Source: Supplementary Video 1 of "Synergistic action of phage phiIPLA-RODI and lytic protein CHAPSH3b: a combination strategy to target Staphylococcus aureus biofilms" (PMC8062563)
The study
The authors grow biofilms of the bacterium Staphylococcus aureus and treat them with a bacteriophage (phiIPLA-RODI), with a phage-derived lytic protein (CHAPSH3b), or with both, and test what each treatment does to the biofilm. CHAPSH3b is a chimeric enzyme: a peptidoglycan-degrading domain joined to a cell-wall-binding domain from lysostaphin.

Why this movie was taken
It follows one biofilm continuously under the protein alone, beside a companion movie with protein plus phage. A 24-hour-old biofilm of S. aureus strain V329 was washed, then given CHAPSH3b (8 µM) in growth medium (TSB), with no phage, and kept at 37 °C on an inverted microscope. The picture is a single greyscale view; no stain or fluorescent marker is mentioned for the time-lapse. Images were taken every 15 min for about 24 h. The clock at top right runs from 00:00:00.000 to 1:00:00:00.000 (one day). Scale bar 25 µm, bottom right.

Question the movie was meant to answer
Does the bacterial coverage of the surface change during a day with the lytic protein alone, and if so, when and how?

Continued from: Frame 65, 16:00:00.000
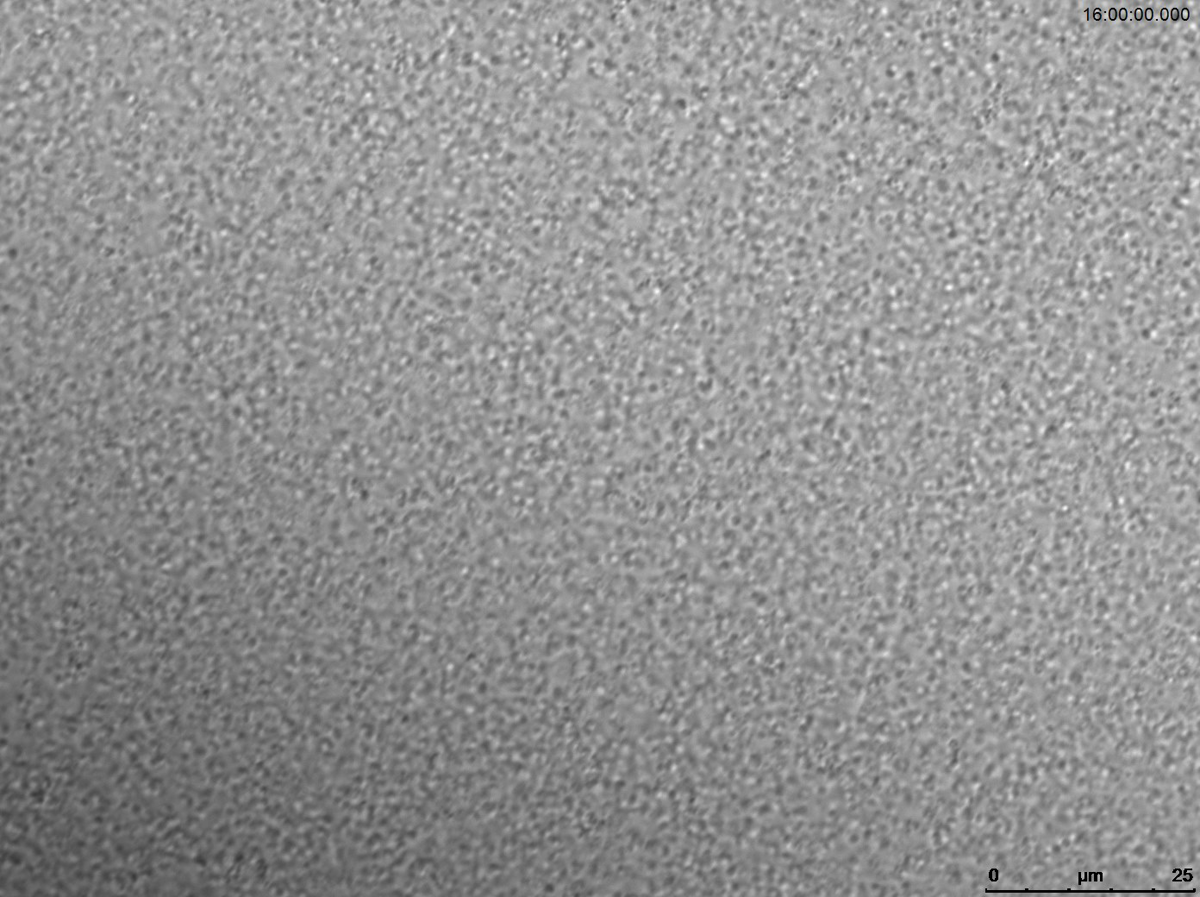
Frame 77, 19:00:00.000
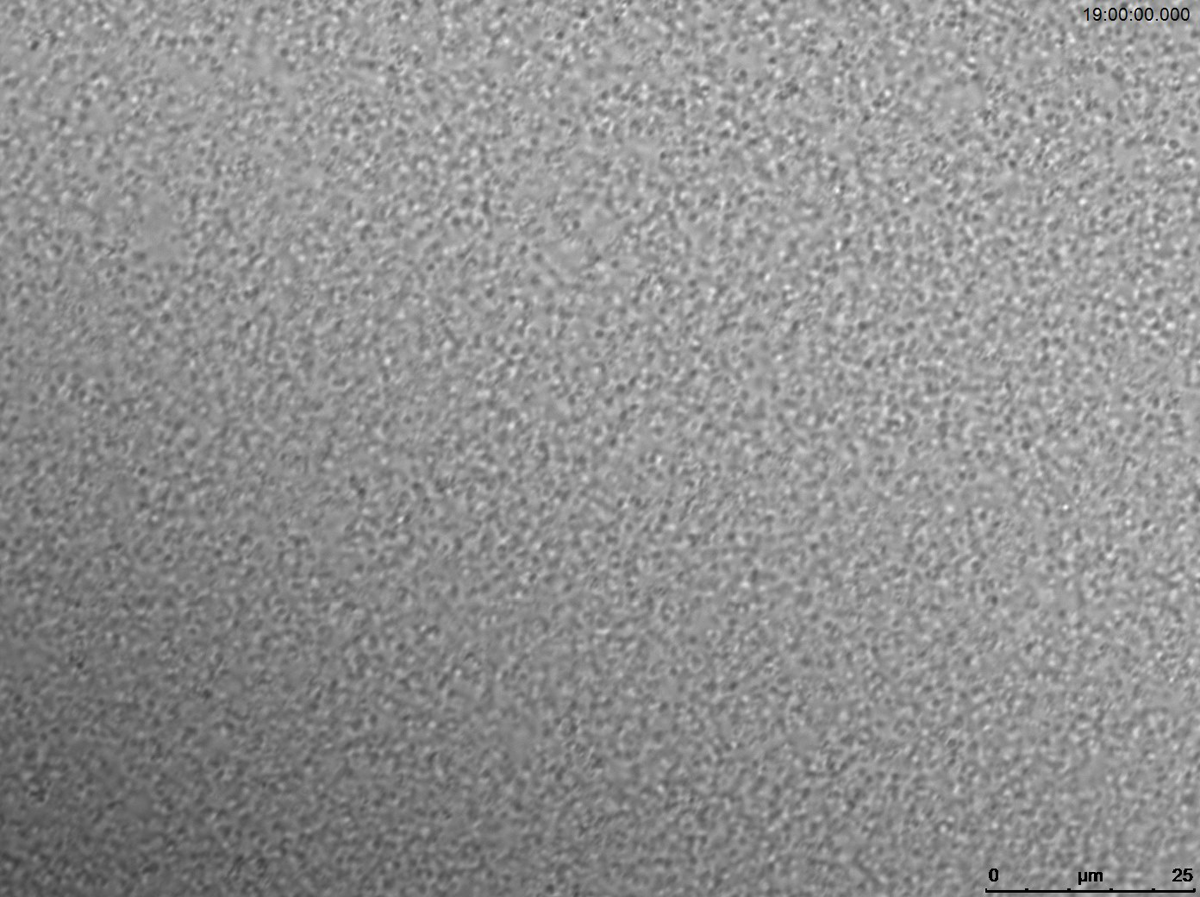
The staphylococci keep the surface covered from 16 to 19 h with no clear net gain or loss, so the plateau continues. Small smooth patches do appear among the cocci, a few of them visible at 19 h, but similar ones at 17 h 30 min and 18 h fill in or shift rather than widening and joining. That differs from the hours after 2 h, when openings grew into lanes. It fits cells drifting within a crowded, partly loose layer better than renewed lysis by CHAPSH3b, although slight focus differences could contribute.

Most cocci still exchange places between time points, but the fixed share keeps growing slowly: about a quarter of the layer now repeats its pattern over 15 minutes, and some groups have kept their place for four hours. Such lasting positions, in a field where nearly everything moved at 8 h, suggest that part of the regrown population has attached. After so long in the same TSB, many cells are probably nearing stationary phase, but growth into depth would be hidden. The cover is thus becoming a patchwork of anchored groups and mobile cells, still far from the start, when almost the whole layer held still.

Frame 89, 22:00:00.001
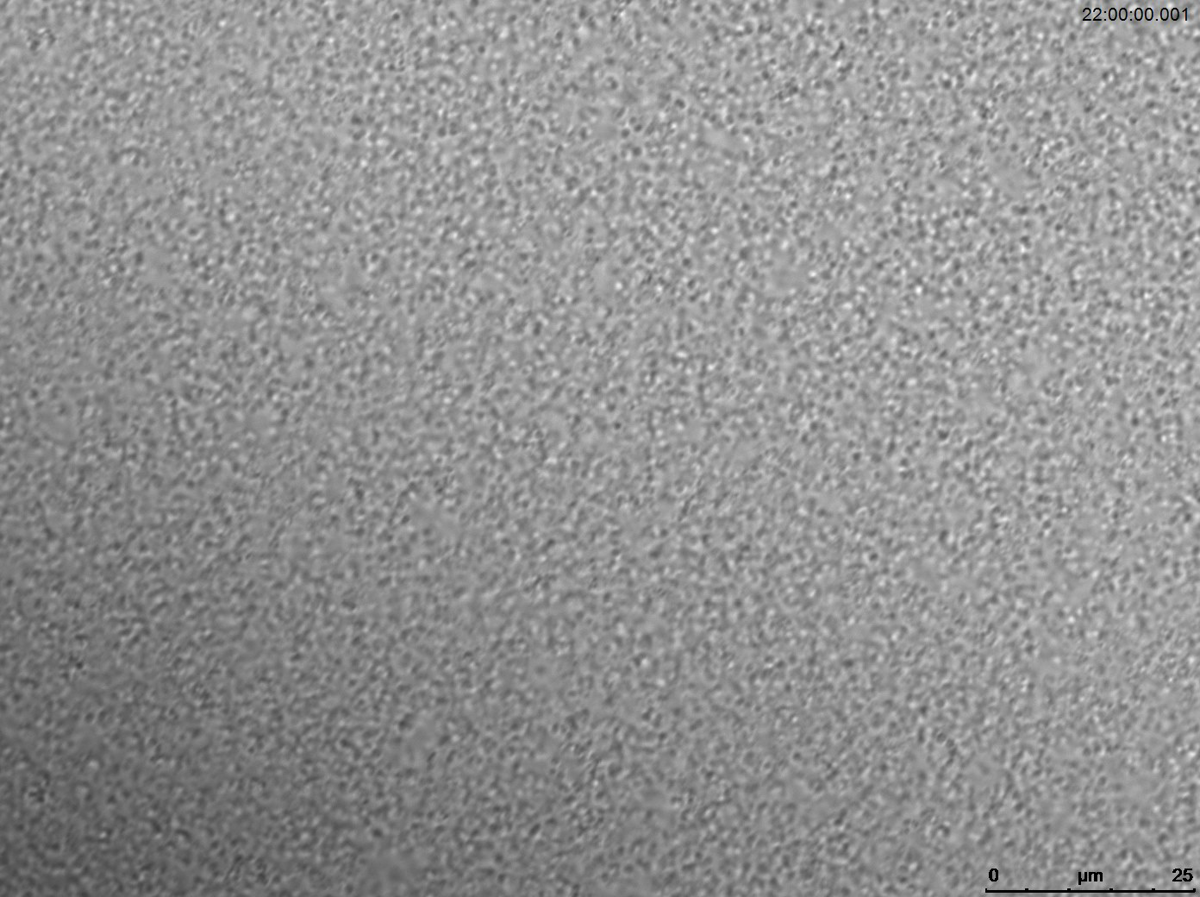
The staphylococci hold the surface at the same near-complete cover from 19 to 22 h, so the plateau has now lasted roughly nine hours. Small smooth patches a few micrometres across open among the cocci, for example around 21 h and again at 22 h, but those I can compare shift or fill within about half an hour, and none widens into a lane. A second round of killing by CHAPSH3b would be expected to leave openings that grow, so cells drifting and settling over the surface remain the better explanation.

Most cocci still change places between time points, and the fixed share is no larger than at 19 h over 15 minutes, about a quarter of the layer. What has grown is its permanence: about a tenth of the layer now repeats a pattern it had four hours earlier. Many separate multicellular groups, not just two or three dark clumps, hold these positions, which makes attached cells a better reading than scattered debris, though a few individual clumps could still be debris. The survivors' descendants are probably near stationary phase in the ageing TSB, although added depth, or slow division balanced by residual lysis, would be hidden here.

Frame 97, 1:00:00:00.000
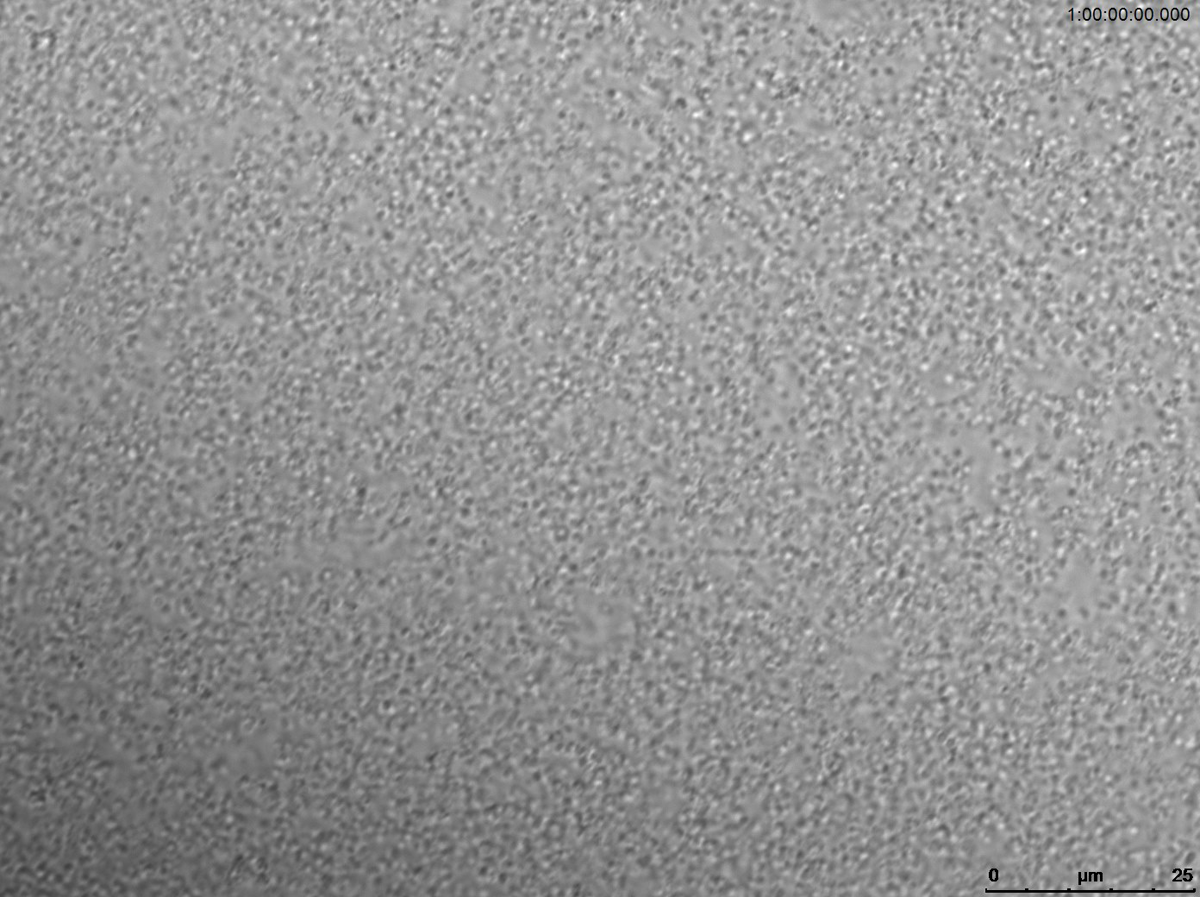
The staphylococci end the day still covering nearly all the surface, but the layer is a little more open than at 22 h. Smooth patches come and go from about 22 h 45 min, and at 24 h several are distinct, mostly 5–8 µm across with one longer. Most cannot be followed between time points, although one may persist over the last 15 minutes, and none has joined into lanes. Drifting or settling of the loosely held cells still explains this best. Slight late loss through starvation, autolysis or residual CHAPSH3b is possible, but the movie ends too soon to tell.

Over the day, with the enzyme alone, the biofilm lost much of its cover between roughly 2 and 5 h, then coverage recovered, mainly by about 10–11 h, probably as survivors divided once effective enzyme ran down. The regrown layer was almost wholly mobile at 8 h, but anchored groups have accumulated since about 10 h: nearly 30% of the layer now holds its pattern over 15 minutes, and most groups fixed at 15–16 h are still in place. Re-attachment has therefore started, though the film is far less fixed than the original, and rebuilding of matrix is not shown. Whether the regrown cells are resistant cannot be judged here.

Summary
*Staphylococcus aureus* cocci withstand turgor with a cross-linked peptidoglycan wall and are held in a biofilm by matrix, which in V329 is known to rely largely on Bap. CHAPSH3b binds that wall and cuts it, so weakened cells should burst. It cannot multiply, and TSB feeds any survivors. The biofilm stayed a continuous, anchored carpet for about 1.5 h, while cell contrast fell steadily. Smooth patches formed locally at 1 h 45 min, multiplied by 2 h 30 min and joined into lanes by 3 h, leaving small islands by 3 h 45 min. Loss bottomed out around 5 h 15 min with cocci still present and about 60% of the surface open. Cover then rose continuously, with about 30% open at 7 h, and the surface had largely refilled by 10–11 h. It held near a plateau, with small shifting openings and a slightly more open layer at 24 h. Division after effective enzyme ran down probably explains the recovery. The returning layer was almost wholly mobile at 8 h; from about 10 h, groups of cells began to hold their places, reaching nearly 30% of the layer by 24 h.

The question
Yes: coverage fell and then recovered. It was near-complete at 0 and 1 h, visibly broken by 3 h and reduced to scattered clusters at 3 h 45 min, with the lowest cover around 5–5.5 h. It was largely restored by 10–11 h, remained high at 13 h and was only slightly more open at 24 h. Loss began at scattered sites that enlarged and merged, without large sheets peeling away. The movie answers whether and when clearly, but how only partly. Unstained cells cannot separate lysis from detachment, or regrowth from settling. One field, without an untreated control in this movie, cannot by itself prove that the enzyme caused the loss.

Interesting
1. Visible loss lags by over 1.5 h, then accelerates from scattered patches, although dilute CHAPSH3b kills free-floating *S. aureus* within minutes (PMC6989612). Slow penetration, or wall damage building to a bursting threshold, could explain this. The early fall in contrast may be damage or focus drift. Labelled CHAPSH3b with a membrane-impermeant DNA dye, over several doses, would time arrival against lysis.

2. The regrown layer covers the surface hours before much of it is anchored. Fixed groups appear at new places, not where the last clusters sat, and accumulate from about 10 h under cells that keep moving. I am fairly confident of this order; that it is re-attachment with new matrix is a guess, and a change in focal plane could contribute. Gentle washing at 8, 16 and 24 h, Bap immunostaining and confocal stacks would test it, beside an untreated biofilm.

3. Cocci remain when loss slows, and cover then recovers, whereas in another strain's younger biofilms an impedance assay found biomass lowest 2 h after CHAPSH3b and unchanged after that (PMC5573737). Enzyme depletion, shielding or tolerance could explain the recovery; depletion is my guess, since repeated exposure to CHAPSH3b did not select resistant mutants elsewhere (PMC6989612). Testing the 5 h supernatant on fresh biofilm, re-dosing, and measuring the susceptibility of regrown cells would distinguish these.

